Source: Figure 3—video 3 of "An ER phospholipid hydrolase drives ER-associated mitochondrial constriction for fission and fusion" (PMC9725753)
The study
The authors examine ABHD16A, an endoplasmic reticulum membrane protein with lipid-modifying motifs, in cultured human cells, and ask whether it has a role in mitochondrial dynamics. They deplete it with siRNA, add it back, and film mitochondria live.

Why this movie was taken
It is the add-back condition of a set of three (control siRNA, ABHD16A siRNA, ABHD16A siRNA plus siRNA-resistant wild-type ABHD16A-Halo). It shows a live U-2 OS cell expressing mMAPLE-OMP25, a photoconvertible label on the outer mitochondrial membrane. Green is the native label; magenta is label converted from green to red by 405 nm light aimed at a single mitochondrion. The Halo tag is not one of the colours described. Single view, Zeiss LSM 880 with Airyscan detector. The paper states 5 min movies at 5 s intervals; no clock or scale bar is visible in the supplied frames, and the first has no obvious magenta, so it may precede photoconversion (unsure).

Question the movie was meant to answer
Does the photoconverted mitochondrion exchange label with, or separate from, other mitochondria during filming, and if so when and where?

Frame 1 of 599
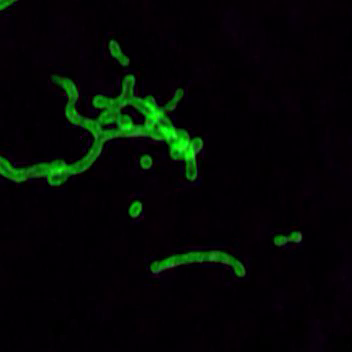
This U-2 OS cell's mitochondria are a population whose shape reflects a balance of fission and fusion. From other work, mitofusins join outer membranes and OPA1 joins inner ones, DRP1 constricts and cuts, and both events often occur where ER tubules cross the mitochondrion. ABHD16A sits in that ER and carries lipid-modifying motifs, so it could plausibly alter the membrane at these sites. Here wild-type protein has been restored after knockdown, but the Halo tag is not displayed, so the frame cannot confirm its level.

mMAPLE-OMP25 marks the outer membrane, which is why many mitochondria appear as rims around a dimmer interior. Converting one mitochondrion makes its membrane proteins traceable: outer-membrane fusion should let converted and native label mix by diffusion, whereas mere contact should not.

No converted label is evident yet, so this is probably the state before conversion. The mitochondria are mixed in form: a branched, looped cluster joined to a long tubule, a separate curved tubule, and several short or round ones. One small mitochondrion is dumbbell-shaped with a thin waist, perhaps constricted before division, though two touching mitochondria would look similar. Within the cluster, the brightest spots are probably overlapping membranes, so crossings there cannot be taken as fusion.

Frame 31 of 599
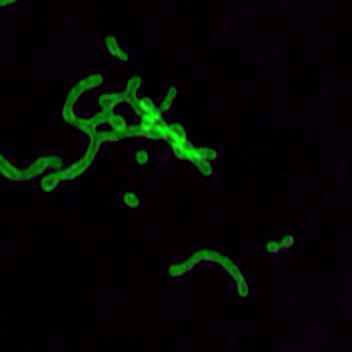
The mitochondria are being moved and bent, with no clear fusion or division. The cluster's free arm swings from a wavy shape into a hook, and the isolated tubule bows into an arch while one end shifts. This is probably motor pulling along microtubules plus tugging by ER contacts, neither of which is labelled. If the movie spans 5 min, this interval is about 15 s.

The most informative change is where the cluster's tail meets the long tubule. The bright knot loosens into two rounded ends lying side by side, so my earlier "joined" was probably wrong: these look like two overlapping mitochondria sliding apart. A division hidden within the overlap remains possible.

The dumbbell mitochondrion travels and tilts as a unit, its waist intact. That suggests its halves are attached, but a narrow waist need not lead to scission. Still no converted label is evident, so mixing of outer-membrane proteins cannot yet be tested.

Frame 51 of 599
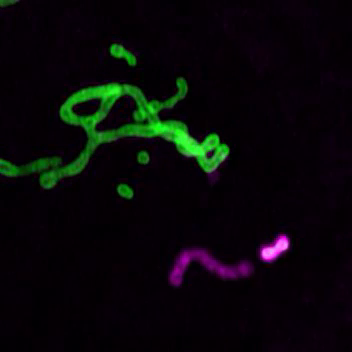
The experiment's tracer is now in place: 405 nm light has converted OMP25 label on the isolated tubule and the dumbbell mitochondrion, while the cluster stays almost entirely native. The tubule carries converted label along its whole length and has almost no native signal left, whereas the dumbbell is much brighter and seems to keep some of both. A gap still separates them, so this is probably the light reaching both, with unequal conversion or bleaching, rather than fusion. Both lobes of the dumbbell carry label, but if both were illuminated, that does not prove their membranes are continuous.

Meanwhile the cluster's hooked arm swings onto a neighbouring branch and closes a loop, and the short rod beside the cluster now appears joined to it by a thin tubule. Either could be fusion, but all partners carry native label, so overlap or tubule extension cannot be excluded. Converted signal rises slightly across the native population in the same step, and a faint converted haze lies just off the cluster's tip. Stray light has probably converted a little label there, displaced as the tip moved between colour exposures; it is not evidence of transfer.

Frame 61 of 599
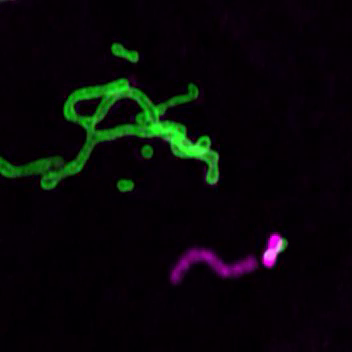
The dumbbell mitochondrion keeps turning, and its converted and native signals no longer coincide: one lobe carries native label on its flank. The two signals look like the same two-lobed body at different tilts, so it probably rotated between the two colour exposures; a small native mitochondrion pressed against it is the alternative. This is not yet evidence of label exchange or division, and the waist still links its lobes. The converted tubule straightens toward the dumbbell and narrows their gap, but gains no evident native label.

In the cluster, the hooked arm's blunt end now projects past the branch it met, so the loop I thought had closed is more likely overlap than fusion. The folded tip at the cluster's other end opens, one limb swinging outward, probably through motor or ER pulling. All this happens in one step, about 5 s if the movie spans 5 min. The faint converted haze there has largely merged with the limb's own outline, as expected of weakly converted label in that limb rather than of transfer.

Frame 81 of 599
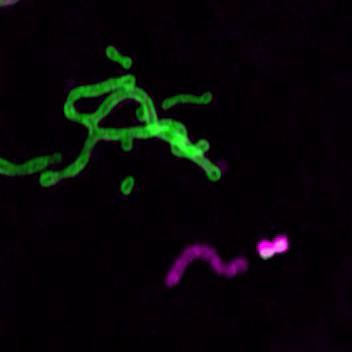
A side branch of the cluster comes free: the rod first straightens while still meeting the looped arm, then within one 5 s step has a rounded end and a clear gap. Division at that crossing is possible, leaving the small stub on the arm's other side as the remnant. Alternatively, a rod merely lying against the arm slid away, since its visible length hardly changes. Its release makes the "joined" state I noted earlier either brief or never true continuity, and native label in both partners cannot decide.

Meanwhile a small round native mitochondrion drifts up against the cluster's lower tubule and now looks like a stub on it, which is contact and not yet proven fusion.

The dumbbell turns further, waist intact. Its native fringe shifts from one lobe's flank to the other lobe, favouring rotation between colour exposures over a fixed native neighbour. The converted tubule pulls back without visible native label, so no exchange is evident.

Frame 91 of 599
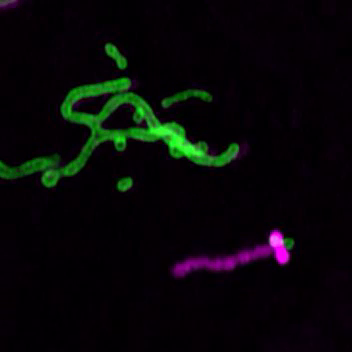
Motion brings the two converted mitochondria into contact within about one 5 s step: the tubule straightens and its end reaches the dumbbell near the waist. This is an encounter, with no evidence of outer-membrane fusion yet. The tubule remains much dimmer and without visible native label, whereas fusion should let OMP25 diffuse between them and even out the signals.

The dumbbell's native and converted images share one lobe but place the other in different positions, strongly supporting rotation between colour exposures. A small native mitochondrion beside it is less likely, as it would not explain why the lower lobe lacks native signal.

In the cluster, the hooked arm's tip separates from the branch beneath, supporting overlap, while the opposite tip extends and curls. Faint converted haze accompanies that moving tip, again as weakly converted label displaced between exposures would. The tail's end rounds into a bulb on a thin neck, possibly constricting, but remains attached.

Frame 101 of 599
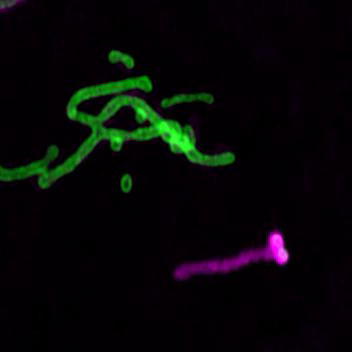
The converted tubule and the dumbbell stay together for another step, about 5 s, but their outer membranes still show no sign of being shared. The tubule's end still rests beside the waist, yet it remains dim, has no visible native label and does not brighten from the junction. Fusion should let OMP25 diffuse across quickly, so tethering or simple contact fits better, although a very recent or narrow opening could be missed.

The dumbbell's native signal now lies on both converted lobes and its side fringe has vanished, further support for rotation between colour exposures. Both lobes thus retain some native label.

In the cluster, the tail's bulb and thin neck relax into a continuous tapered end, so the possible constriction I flagged did not lead to division here. This end now touches the neighbouring long tubule, whose tip turns away; fusion cannot be judged because both are native. The hooked arm pushes outward and bends at its tip, while the opposite tip uncurls, probably through motor or ER pulling.

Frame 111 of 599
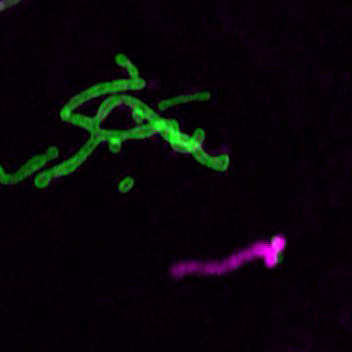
The converted tubule and the dumbbell have probably fused their outer membranes, giving the first good evidence of label exchange. Within one step, about 5 s, the tubule's near end brightens by half or more, though it stays below the dumbbell, and converted signal fades along it to a far end that has not yet risen. That gradient is what OMP25 diffusing from a label-rich membrane through a new opening should produce. Contact preceded it by about 10 s, so what I called tethering or simple contact now looks like docking before fusion. Overlap could brighten the junction but explains the graded rise along the tubule less well; continued evening-out would settle it. The tubule still shows no native label, perhaps because the dumbbell's small pool is diluted. Inner-membrane fusion is not reported.

The dumbbell's native signal dims and is again displaced to its flanks, consistent with rotation between exposures as well as dilution.

Among native mitochondria, the cluster's tail separates from the long tubule, so that contact was transient, while a short rod swings onto the hooked arm's tip, where fusion cannot be judged.

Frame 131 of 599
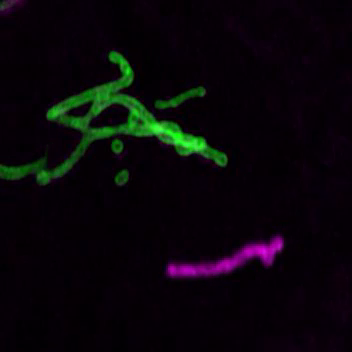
The converted tubule and dumbbell now share one outer membrane: the OMP25 label has kept spreading and nearly evened out. Over two steps, about 10 s, the tubule brightens toward its far end while the dumbbell dims. At the first step the dumbbell is still the brighter part, but by the second the two nearly match. A donor losing signal as the recipient gains it is what diffusion through a fusion opening predicts. Overlap alone would not brighten the distant end, so I would drop it as an explanation. The dumbbell persists as a forked end on the tubule. Its native label is no longer evident, although the cluster's falls only by about a tenth, so it has probably been diluted into the tubule more than bleached. Inner-membrane fusion remains untested.

Among native mitochondria, the small round one leaves the lower tubule at about its original size, so its contact was probably transient docking. The cluster's tail meets the long tubule again. The hooked arm and the rod now form one smooth bend, which suggests fusion, but both carry native label, so end-to-end contact remains possible.

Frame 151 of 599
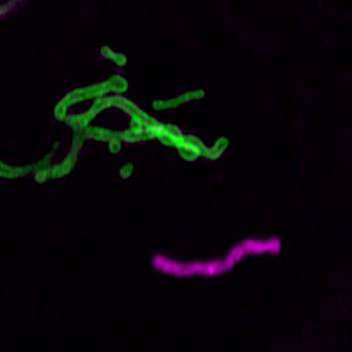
The fused converted mitochondrion is remodelling into a single tubule. Within about one 5 s step its forked end, formed by the former dumbbell, opens into a zigzag, and by the next it has nearly straightened in line with the rest. Converted OMP25 stays roughly even along the whole length as the bend relaxes, as expected of one continuous outer membrane rather than two crossing mitochondria. It has no evident native label and no contact with the native population, so no new exchange or division is seen.

Among native mitochondria, the short rod comes off the hooked arm within one step, leaving two blunt ends. It is still about its original size, so the fusion I suggested there was probably end-to-end contact, though brief fusion then division is possible. The freed rod has a thin waist but stays whole. The arm then lifts off the branch beneath, favouring overlap there, and its tip rounds or folds. The small round mitochondrion touches the lower tubule again, probably another transient docking.

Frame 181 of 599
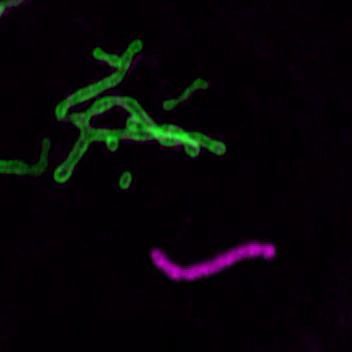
The fused converted mitochondrion stays whole: it bends and smooths over about 15 s, but OMP25 remains roughly even along it and it touches no native mitochondrion. No further exchange or division is seen.

The native cluster's clearest change is at its hooked arm. By the last step the arm's inner bend has become a blunt end, with a gap from the branch it seemed to continue into. This suggests division there, possibly under pull as the arm straightens, although two abutting or overlapping mitochondria sliding apart would look alike.

Before that, the arm's rounded tip extends within one step to meet the waisted rod, then pushes past it, leaving the rod as a side branch. The bright crossing initially suggests overlap; the junction persists as they move, making tethering or end-to-side fusion possible.

The tail leaves the long tubule again, supporting transient contact, whereas the small round mitochondrion stays on the lower tubule, a longer docking than I expected.

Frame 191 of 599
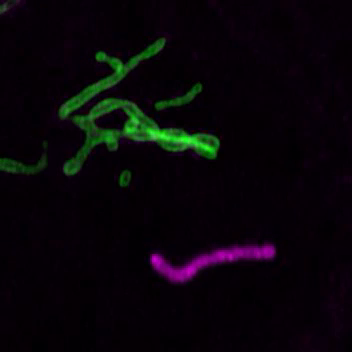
The lower tubule of the native cluster may be starting to divide: within one step, about 5 s, it thins to a faint link just beyond the docked round mitochondrion. DRP1 constriction at an ER crossing could do this, but neither is labelled, and stretching could look alike. The round mitochondrion now blends more closely into the tubule, so fusion there is possible, though shared native label cannot prove it.

The freed arm straightens and stretches outward while its other end stays apart from the branch, supporting the division I suggested. The waisted rod travels with it as a side branch, favouring tethering or end-to-side fusion over chance overlap.

At the cluster's opposite end, two tips slide level and lie side by side, their adjoining membranes bright, as expected of two limbs twisted together. A separate native rod loses its thin waist without dividing, so that narrowing was reversible.

The converted mitochondrion bends more sharply but remains whole, evenly labelled and isolated from native neighbours.

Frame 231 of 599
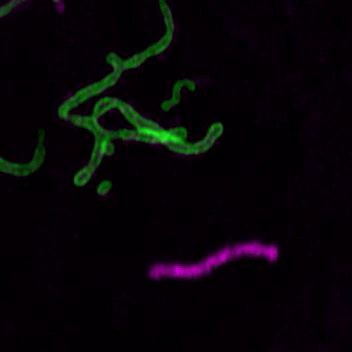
The native cluster's two twisted limbs are unwinding. Over about 20 s one limb's tip swings out into a free hook while the other's draws back, shortening the bright strip where they adjoin. Limbs that slide apart like this were probably overlapping with separate outer membranes, pulled by motors or ER contacts.

The faint link in the lower tubule thickens into a continuous tubule, so the division I suspected did not follow. The docked round mitochondrion now shows a bright line where it meets the tubule, favouring apposed membranes over fusion. The freed arm extends a thin tip, retracts it, then stretches out of view, while its blunt end touches the branch again, so my division there is less secure: re-contact or an unbroken link is possible.

The converted mitochondrion unbends but stays whole and isolated, with no new exchange. A small converted spot at the field's edge, far from it, is probably another labelled mitochondrion arriving.

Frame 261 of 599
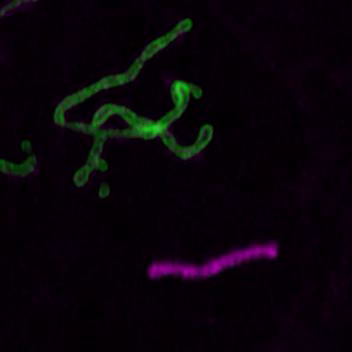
The native cluster makes a new contact and may shed a fragment nearby. Within one step, about 5 s, the drawn-back twisted limb shoots out past the persistent bright crossing and meets the free S-shaped rod. The rod then folds closer against the limb's tip, where brightening favours overlap or docking, although fusion cannot be excluded because both carry native label.

The neighbouring long tubule's tapered tip shortens, rounds into a bulb and, by the last step, shows a gap behind it. This suggests a small fragment dividing off, but an out-of-focus link could look alike.

The docked round mitochondrion slides along the lower tubule as a distinct body, favouring tethering over fusion. The stretched arm recoils, its side branch disappearing into line with it; its base looks continuous with the branch, further weakening the division I suggested there.

The converted mitochondrion flexes but stays whole, with no new exchange. The converted spot at the edge is replaced by a native tubule, so it may have been weak signal displaced by motion.

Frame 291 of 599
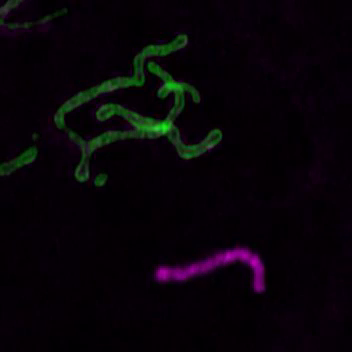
The free S-shaped rod makes a brief encounter with the long arm of the native cluster. Within one step, about 5 s, it sends a thin extension across to the arm, but by the next this has let go. In the last step a blunt tip reaches back toward the now-kinked arm and stops short. Quick release favours contact over lasting fusion, probably driven by motor or ER pulling. The rod's bright crossing with the cluster's limb persists as their free ends rearrange, so tethering there is likely and fusion remains possible.

The looped limb's end comes off the lower tubule and stays free, supporting overlap, though division is possible. The docked round mitochondrion disappears within one step while the other small round one remains; it may have fused with the tubule or left focus. The long tubule's suspected fragment vanishes, then a smaller dot appears, so that division stays uncertain.

The converted mitochondrion bends into a hook but remains whole, evenly labelled and isolated, with no new exchange or division.

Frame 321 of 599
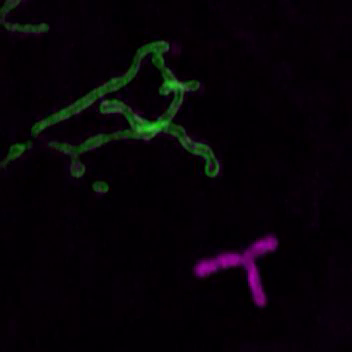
The converted mitochondrion may have divided, its first candidate split since the fusion. The hook tightens over about 10 s, then one further step (about 5 s) leaves three arms. The combined length is nearly unchanged, and the long limb has shifted along itself while the short one stays near its place. This fits scission at the bend, after which the long piece slid past the other's end. A still-connected tubule drawn into a branch could look the same, and equal label cannot decide. The dim junction argues against simple overlap. No native neighbour takes up converted label.

In the native cluster, the long arm's base loses its faint link to the lower tubule and stays apart, so I would revive the separation I had discounted. The base then meets the neighbouring long tubule and releases it. The lower tubule shows a break that becomes a narrow waist, then a continuous tubule, suggesting reversible constriction or brief division and refusion. The S-shaped rod now holds its contact with the arm, so docking or fusion is possible there.

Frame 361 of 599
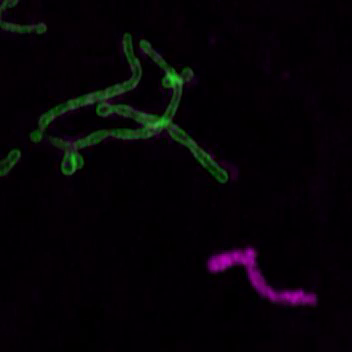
The converted mitochondrion keeps three arms, but their changes argue against two pieces simply sliding past each other. Over about 20 s the lower arm nearly doubles in length and curves outward. It draws on both other arms: the short upper arm shrinks to a stub and the third arm loses about a third of its length, much of the change coming within one 5 s step. Combined length and total converted label hardly change. One cut would leave two pieces of fixed length, yet no pairing of the arms keeps its length. A branch point moving along a still-continuous outer membrane, probably pulled by a motor, fits better, though overlap hiding part of an arm, or further division and refusion, could mislead. No native mitochondrion gains converted label.

In the native cluster, the long arm's faint link to the lower tubule returns within one step, so its separation was brief or only apparent. The arm's tip leaves the S-shaped rod within one step, then swings upright, so the contact I thought had settled was probably docking. The rod's crossing with the limb persists. A small round mitochondrion dims, probably leaving focus, then returns and presses against the lower tubule's swelling; the bright line between them favours apposition over fusion. Beside the arm's base, a small body appears as the neighbouring tubule withdraws, then docks there. It may be the suspected fragment, or an unrelated mitochondrion.

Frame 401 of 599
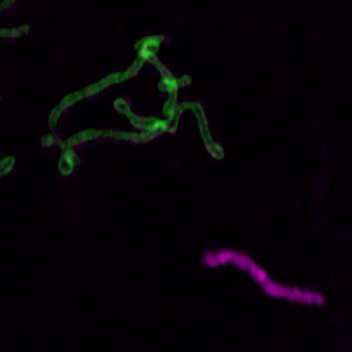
The converted mitochondrion returns to a single tubule, so the division I suspected was either brief or never happened. Within one step, about 5 s, the upper stub disappears and the remaining two arms align as a smooth curve, which then holds for about 15 s. A branch sliding back into one continuous outer membrane explains this most simply. Scission followed by refusion, or two pieces abutting end to end, remains possible because both would carry equal label. No native mitochondrion takes up converted label.

In the native cluster, the long arm meets the S-shaped rod again and stays there while its tip projects, swings and curls. Its mobile tip and bright crossing favour overlap or tethering. The lower tubule dims, shows a gap between tapered ends, then is continuous again one step later. This second reversal suggests a recurring constriction or brief division and refusion, though a segment leaving focus could look alike. The free limb buckles and folds beside its crossing, probably under motor or ER pulling.

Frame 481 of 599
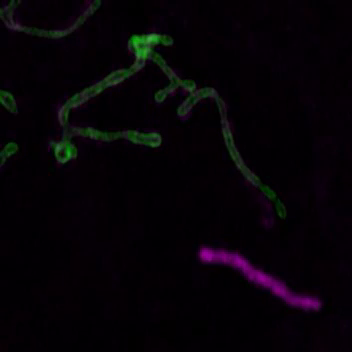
The native cluster comes apart as one limb slides out over the end of the lower tubule. Over about 30 s its inner tip draws in while its outer end extends toward the converted mitochondrion, then within one further step (about 5 s) it is free, leaving blunt ends on both sides. Matched retraction and extension suggest a separate mitochondrion pulled along by a motor, so treating it as a cluster limb was probably wrong; division hidden in the overlap is less likely. The short limb that crossed the S-shaped rod also leaves the crossing: its blunt lower end rides up along the sliding mitochondrion and is drawn in to the rod. The rod and limb then touch that mitochondrion, part from it and touch again, fitting transient contact.

The freed mitochondrion's leading end is now thin and beaded, as stretching or constriction could produce, but no fragment has clearly left. Faint converted signal beside that end is probably displaced by motion between exposures, not transferred label. The lower tubule thins again and regains continuity, so narrowing there recurs without lasting division.

The converted mitochondrion flexes and straightens, whole, evenly labelled and still separated from the approaching native tip, so no new exchange occurs.

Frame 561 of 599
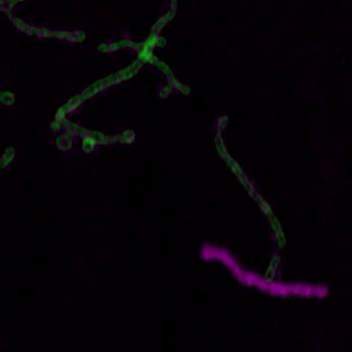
The freed native mitochondrion reaches the converted one and narrows sharply behind its tip there. Over about 40 s its leading end advances, draws back, briefly puts out a side stub, then advances again. In the last steps it tapers to a small bulb on a thin neck, then a gap in native label separates a short, rimmed piece touching the converted tubule. Constriction followed by division, perhaps aided by motor pulling, could give this order. However, the weak converted signal this mitochondrion carries still bridges the gap, so a thin link probably remains. The piece shows no clear gain of converted OMP25, so this is contact without evident fusion, though it may be too recent to judge.

The earlier beading in this end smoothed without division, and a gap near its rear closed within a step or two, so narrowing here is often reversible.

The cluster's arms rearrange around its bright crossing, while small round bodies separate along the lower tubule, favouring docking over fusion. The converted mitochondrion flexes but stays whole.

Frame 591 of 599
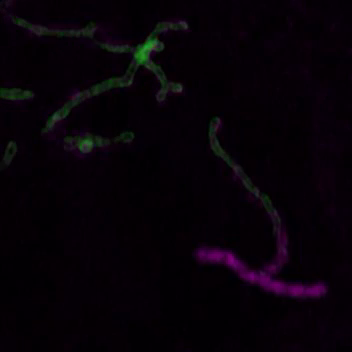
The native mitochondrion has probably fused end-to-side with the converted one, the first good evidence of exchange with the native population. Over three steps, about 15 s, contact comes first. Converted OMP25 then rises at the native tip, well above the weak signal this mitochondrion already had, while the converted tubule dims beside it, and one step later label fades along the native tubule from the junction. Donor loss with graded recipient gain fits diffusion through an outer-membrane opening. Overlap alone should not carry label up the tubule, though further evening-out would strengthen this. Native label falls sharply over the same stretch but less beyond it, consistent with native protein leaving, though it is not clearly seen spreading into the converted tubule. Inner-membrane fusion remains untested.

The gap behind the tip closed before label spread, so it was either brief division and refusion or a link too faint to see in native label.

In the native cluster, the long lower arm separates from the small tubule beneath it, while another arm nearly meets a neighbouring tubule; shared native label leaves division and fusion there unresolved.

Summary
Mitochondrial shape reflects a balance of fusion, fission and motor or ER pulling. In this U-2 OS cell with ABHD16A restored, converted outer-membrane OMP25 reports membrane sharing. Times assume the frames span 5 min.

Converted label is evident by about 25 s on a tubule and a small dumbbell mitochondrion, which is brighter. The two touch at about 45 s. At 55 s label grades along the tubule, and by 65 s it has nearly evened out as the dumbbell dims, so their outer membranes have probably fused. The product straightens into one tubule by about 75 s. At about 2 min 40 s it forms three arms, and by about 3 min 5 s it is a single tubule again.

The native population meanwhile makes many contacts, thins and regains continuity, and one long mitochondrion slides free just before 4 min. That mitochondrion touches the converted tubule at about 4 min 40 s. Label enters its tip about 10 s later, and by 4 min 55 s fades along it from the junction, probably a second, end-to-side fusion.

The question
Exchange is answered fairly clearly; separation only partly. Converted label first spreads from dumbbell to tubule where the tubule's end met the dumbbell's waist (contact in frames 91–101, spread in 111–131). Both partners were already converted, but unequal brightness made transfer visible. The second exchange, with a native mitochondrion at the converted tubule's side, appears in frames 581–591; too little movie remains to see label even out. Native mitochondria carry weak converted signal from the moment of conversion, here and in the control and knockdown movies, so faint signal alone is not transfer; both exchanges show gradients well above it.

No lasting separation of the converted mitochondrion is seen. The three-armed stage (frames 321–361, single from 371) is more likely a moving branch, but division and refusion remain possible. One movie cannot show that ABHD16A causes these events; that needs event rates across many control, knockdown and add-back cells.

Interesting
1. Contact is not commitment. Several native contacts ended without evident fusion, while both traced exchanges followed about 10 s of docking. Tethering and fusion may be separately controlled steps. Moderately sure, because native fusions are invisible. Test: convert many single mitochondria, measure contact-to-transfer times, and deplete mitofusins.

2. Narrowing is often reversible. The lower native tubule repeatedly thinned or gapped and became continuous again, as did the tip that later fused, where weak converted signal still bridged the native gap. Constriction may assemble without cutting, or pieces may quickly refuse. In neurons the inner compartment narrows repeatedly and reversibly, independently of the outer membrane (PMC5472732), whereas here it is outer-membrane label that thins. Fairly sure of the narrowing, unsure of its cause, as focus drift is possible. Test: volume imaging with labelled DRP1 and ER, plus a matrix tracer.

3. The converted tubule's third arm formed from one limb's length, then the lower arm grew at the expense of both others while combined length stayed nearly constant. No pairing of arms kept a fixed length, which a single scission into two sliding pieces would predict. A sliding branch point in one continuous membrane fits better, perhaps drawn by a motor; KIF5B can pull mitochondrial tubules at ER contacts (PMC7478960). Moderate to low confidence, because hidden overlap could distort arm lengths. Test: bleach one arm and watch for recovery, with microtubules and ER labelled.

